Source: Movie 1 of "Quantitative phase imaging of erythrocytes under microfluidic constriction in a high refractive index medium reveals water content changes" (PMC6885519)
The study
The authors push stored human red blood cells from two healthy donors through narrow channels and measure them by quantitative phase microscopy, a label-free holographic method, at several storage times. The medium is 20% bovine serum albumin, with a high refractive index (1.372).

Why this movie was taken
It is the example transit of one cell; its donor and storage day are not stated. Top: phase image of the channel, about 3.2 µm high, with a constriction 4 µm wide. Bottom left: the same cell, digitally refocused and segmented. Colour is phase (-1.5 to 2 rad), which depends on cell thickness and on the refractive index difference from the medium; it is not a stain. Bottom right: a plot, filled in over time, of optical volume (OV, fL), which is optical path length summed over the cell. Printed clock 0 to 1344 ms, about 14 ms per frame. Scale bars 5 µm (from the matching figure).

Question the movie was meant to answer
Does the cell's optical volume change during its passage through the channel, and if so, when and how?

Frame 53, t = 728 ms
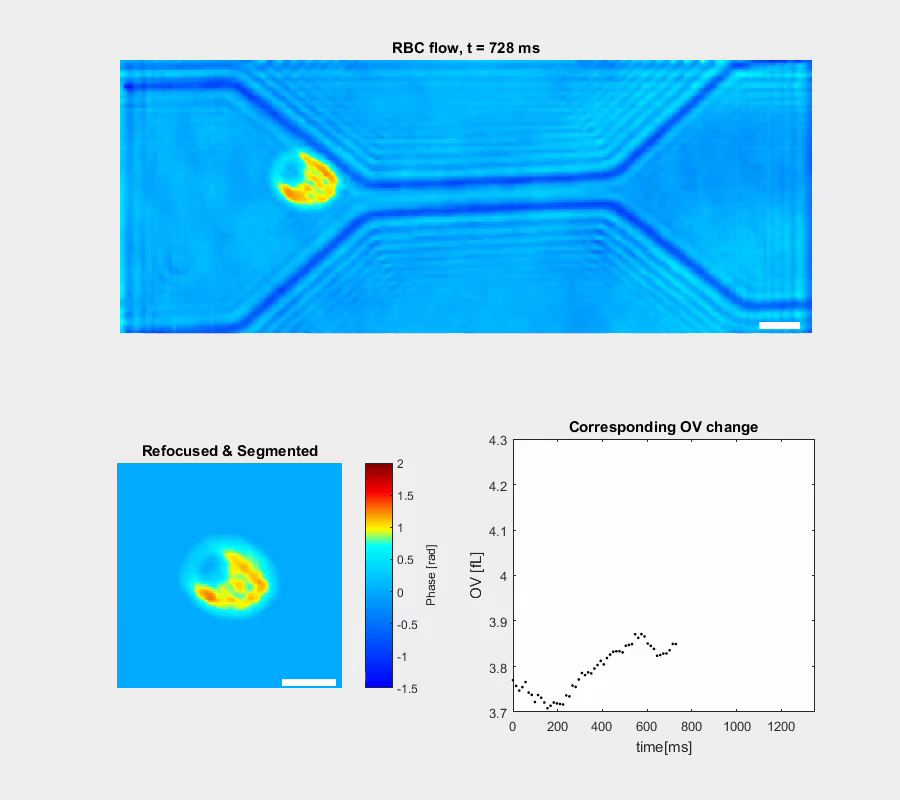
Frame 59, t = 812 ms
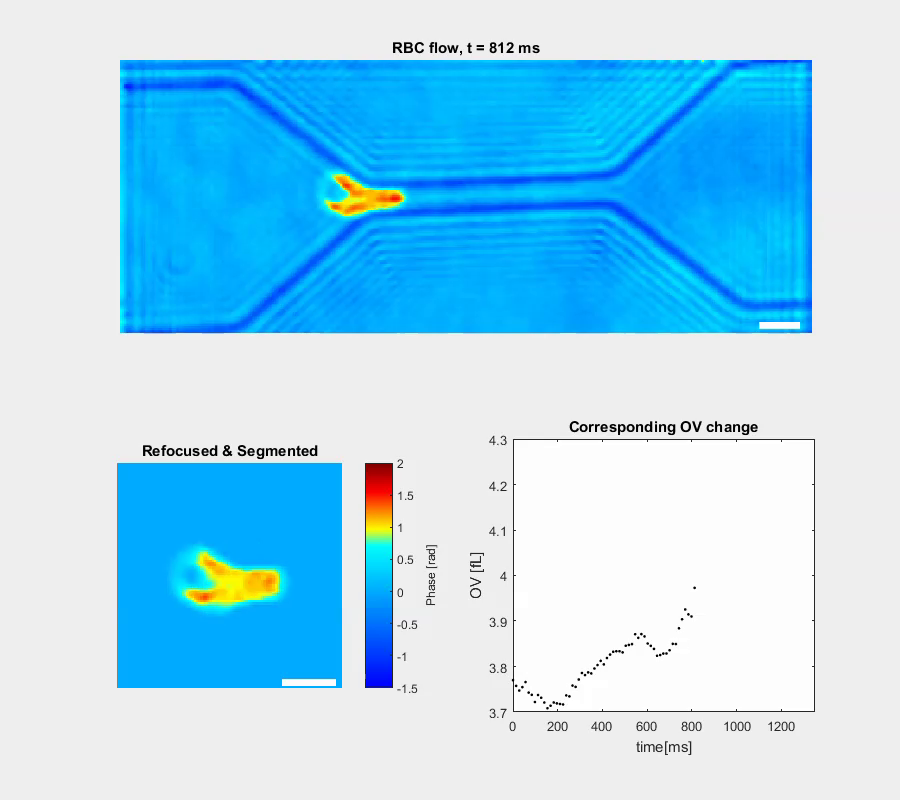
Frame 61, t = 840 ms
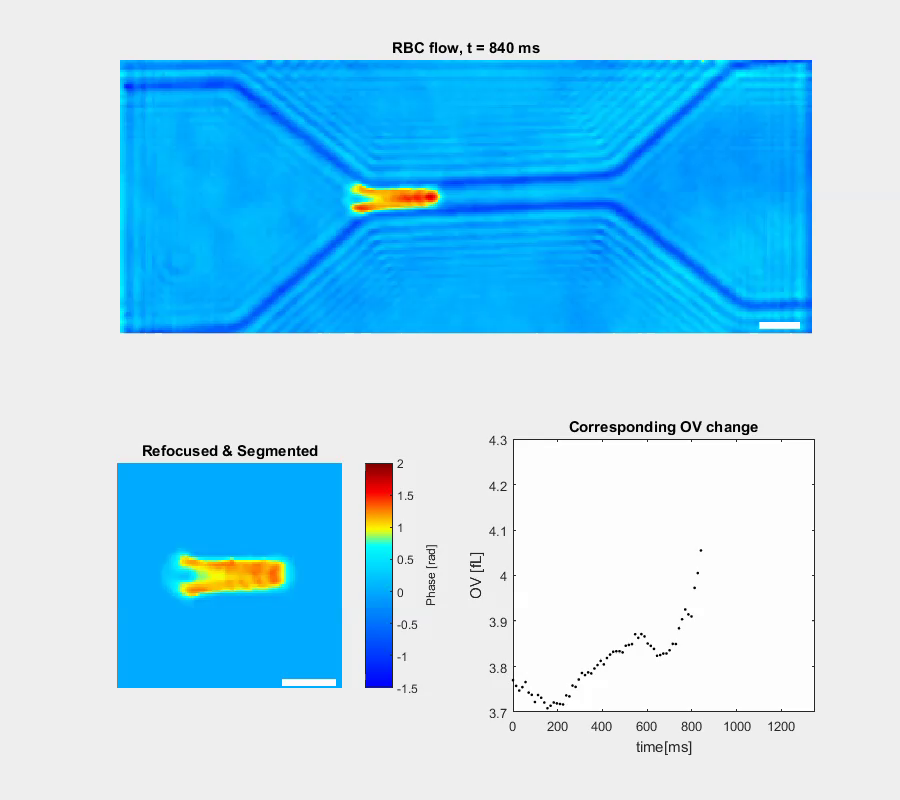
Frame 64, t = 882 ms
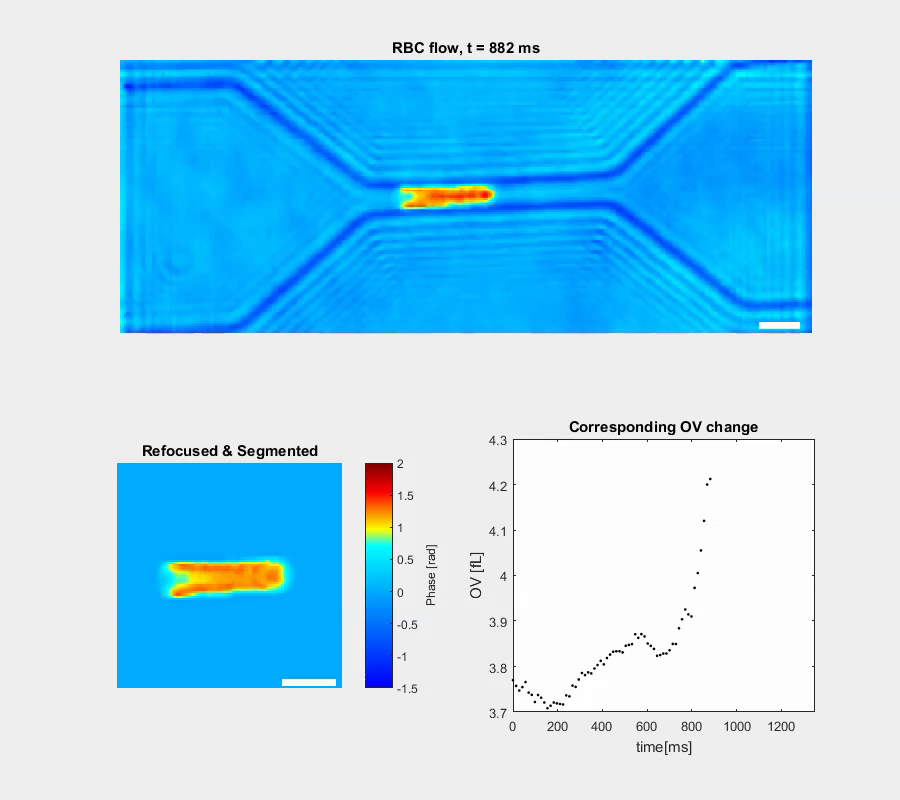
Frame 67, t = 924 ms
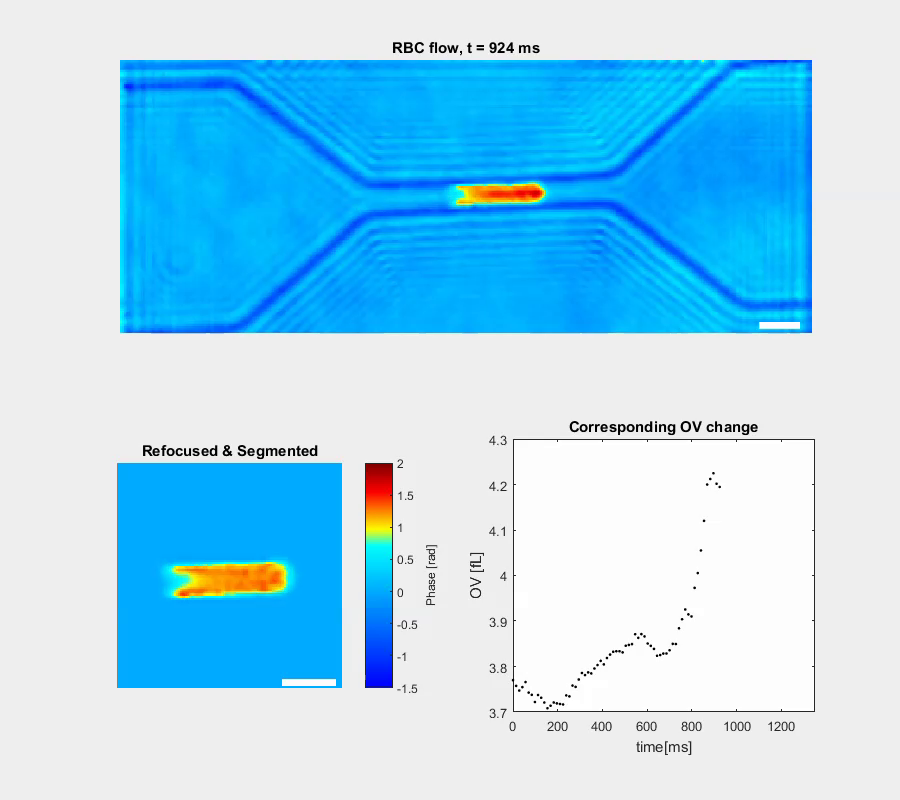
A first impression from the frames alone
Optical volume rises about 9-10% during confinement, plateaus, then reverses on exit. Seen: the plotted optical volume climbs from about 3.85 fL at 728 ms to 4.20-4.22 fL once the cell is fully inside. It holds until about 952 ms, then returns to 3.84-3.87 fL by about 1110 ms. Established: pure reshaping should not change optical volume, while losing water into a medium of higher index than water raises it. Inference: this is either a fast, reversible water loss of roughly 10 fL that stops by itself, or an optical error present only while cell and walls are imaged together. The water reading needs a drive that is not evident here, and a plateau reached just as entry ends is unusual for continuing pressure-driven filtration. The wall's own fringe is negative and already removed, so it does not explain the rise.

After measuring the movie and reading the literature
Squeezed red cell's signal jump is probably optical
In the one red blood cell filmed, optical volume rises about 9% inside a narrow channel and falls back on leaving; the paper calls this water loss, but the return looks too fast and the pressure needed too large, and in simulation a cell that loses no water usually shows a similar jump between the channel walls, although no experiment has tested this.

No experiment available here can prove the cause: the paper contains no bead control in the constriction, and the movie shows one cell. What follows is one confirmed measurement and an inferred explanation.

The rise is real as a measurement. Digitised from the plot, optical volume climbs from 3.86 fL at frame 53 to 4.209 ± 0.009 fL (frames 63-69) and settles at 3.852 ± 0.007 fL from about 1110 ms, a 9.3% excursion against noise under 0.01 fL. Phase decoded from the images reproduces it. It is not new: Fig. 2b plots this cell, and expelled water is the paper's central claim.

Water is a poor explanation. The authors' stationary cells needed an extra 100 mOsm for a similar change. Holding out 10 fL requires roughly 170 kPa, while flow at 152 µm/s should drop only tens of pascals along the constriction (viscosity assumed). Return is also too quick: at a published permeability, 0.15 fL of excess should remain at 1120 ms and none does, although a permeability three times higher would nearly fit.

Optics is a sufficient explanation in a model. I simulated a cell of fixed volume and index, with the empty-channel image divided out. In a first scan the result depended on assumptions: 18 of 36 settings read at least 7% high, and 10 of 36 read low. I then chose wall settings by fitting the wall pattern in the movie itself. At those settings 23 of 24 cases read at least 7% high in focus, and 17 of 24 with minimum-area refocusing like the paper's; the same shapes without walls did so in 0 of 24. Real loss of 10 fL gave +10.4%, so the model would detect water loss.

Several results go against too strong a claim. The wall fit is only fair and prefers a slot narrower than nominal. At one shared defocus the walled rise is only 0.8-7.5%; at the opposite defocus, cells without walls already read 5.6-8.3% high. Focus could therefore share the blame. The model does not reach the 38% of the paper's most extreme cell. Optical volume also wanders 4.4% before the cell touches anything, which fits position-dependent error but may have another cause.

Wall artefacts in phase imaging are known in general; only their application here is left as new. For this cell I put an optical origin at about 85%, walls as main component at about 60%, and water at about 7%. I make no claim about the storage trend. A rigid bead in the same channel would settle it.

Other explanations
1. Reversible water loss (the authors' reading), about 7%. For: right sign and size in this medium; stationary cells respond to osmolarity as expected; first-order lag fits with free channel ends allow lags up to about 60 ms; Pf 0.1 would fit the return fairly well (rms 0.025-0.028). Against: that Pf is three times the published value; pressure short by orders of magnitude; plateau reached as entry ends.
2. Focus, shape or high-phase error without walls, about 25% as the main component. For: +5.6 to +8.3% at a shared +1 µm defocus (24 settings); about 2% rise in the taper; 4.4% drift in the open chamber. Against: 0 of 24 reached +7% in focus or at minimum-area focus.
3. Mask cutting the thin rim of the free cell, under 10% as main cause. Against: wide-margin sums rise too.
4. Background fit or local offset: a contributor only. It would need about 0.26 rad over the 13 µm² change in mask area; measured ring offsets are -0.01 to -0.07 rad. It may explain the slow pre-squeeze drift.
5. Channel deformation, under 3%: the device is SU-8 and glass (inference).
6. Ion loss through Piezo1/Gardos channels: too slow and not so quickly reversible (established knowledge).

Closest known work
PMC6885519 (source, opened): same phenomenon, same cell and figure; it attributes the change to water.
PMC7915968 (opened, passages): nearest to the optical reading; says device/medium index mismatch causes artefacts and ambiguity near interfaces in quantitative phase imaging and recommends index-matched devices. It does not treat squeezed red cells. What is left as new is only the application to this result, with a simulated size and a kinetic argument.
PMC3869693 (opened, passages): human red cell Pf 3.27e-2 cm/s, k 6.15 /s at 15 °C; the kinetic limit used.
PMC7644884 (opened, passages): cytoskeleton not strong enough to expel much water against an osmotic gradient; pressures of tens to thousands of Pa. Other cells and time scale.
PMC6190292 (opened, passages): red cells held in a 3.24 x 3.5 µm constriction darken and shorten by 15% on average over 5 min, interpreted as shape change; minutes, not 100 ms.
PMC8465484 (opened, passages): later work from the group; cites the source, no constriction test in the passages found.
Gambhire et al. (source ref 40, suggests possible volume loss): not found by search, not read.

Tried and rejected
Tight mask: rejected as main cause, since sums at four margins all rise. Local background offset: about fourfold or more too small. Strictly zero-lag position model: a lag of about 7-14 ms fits better with nominal channel ends; with free ends the best is 42 ms, and 100 ms or more is worse, so the lag fit alone is not decisive. Wall index 1.56: mostly gives the wrong sign (9 of 12 negative in focus) but fits the movie's wall pattern worse. Reader's claim that the removed wall fringe cannot explain the rise: not safe, because in the model dividing out the empty-channel field leaves an error that vanishes when walls are removed (23 of 24 against 0 of 24). My first small simulation ranged from -2 to +12%, which prompted the scans; a finer grid changed one case from 4.25 to 4.30 fL. In a check the free cell's minimum-area focus sat at the edge of the search; a check widened the range and it stayed at -2 µm.

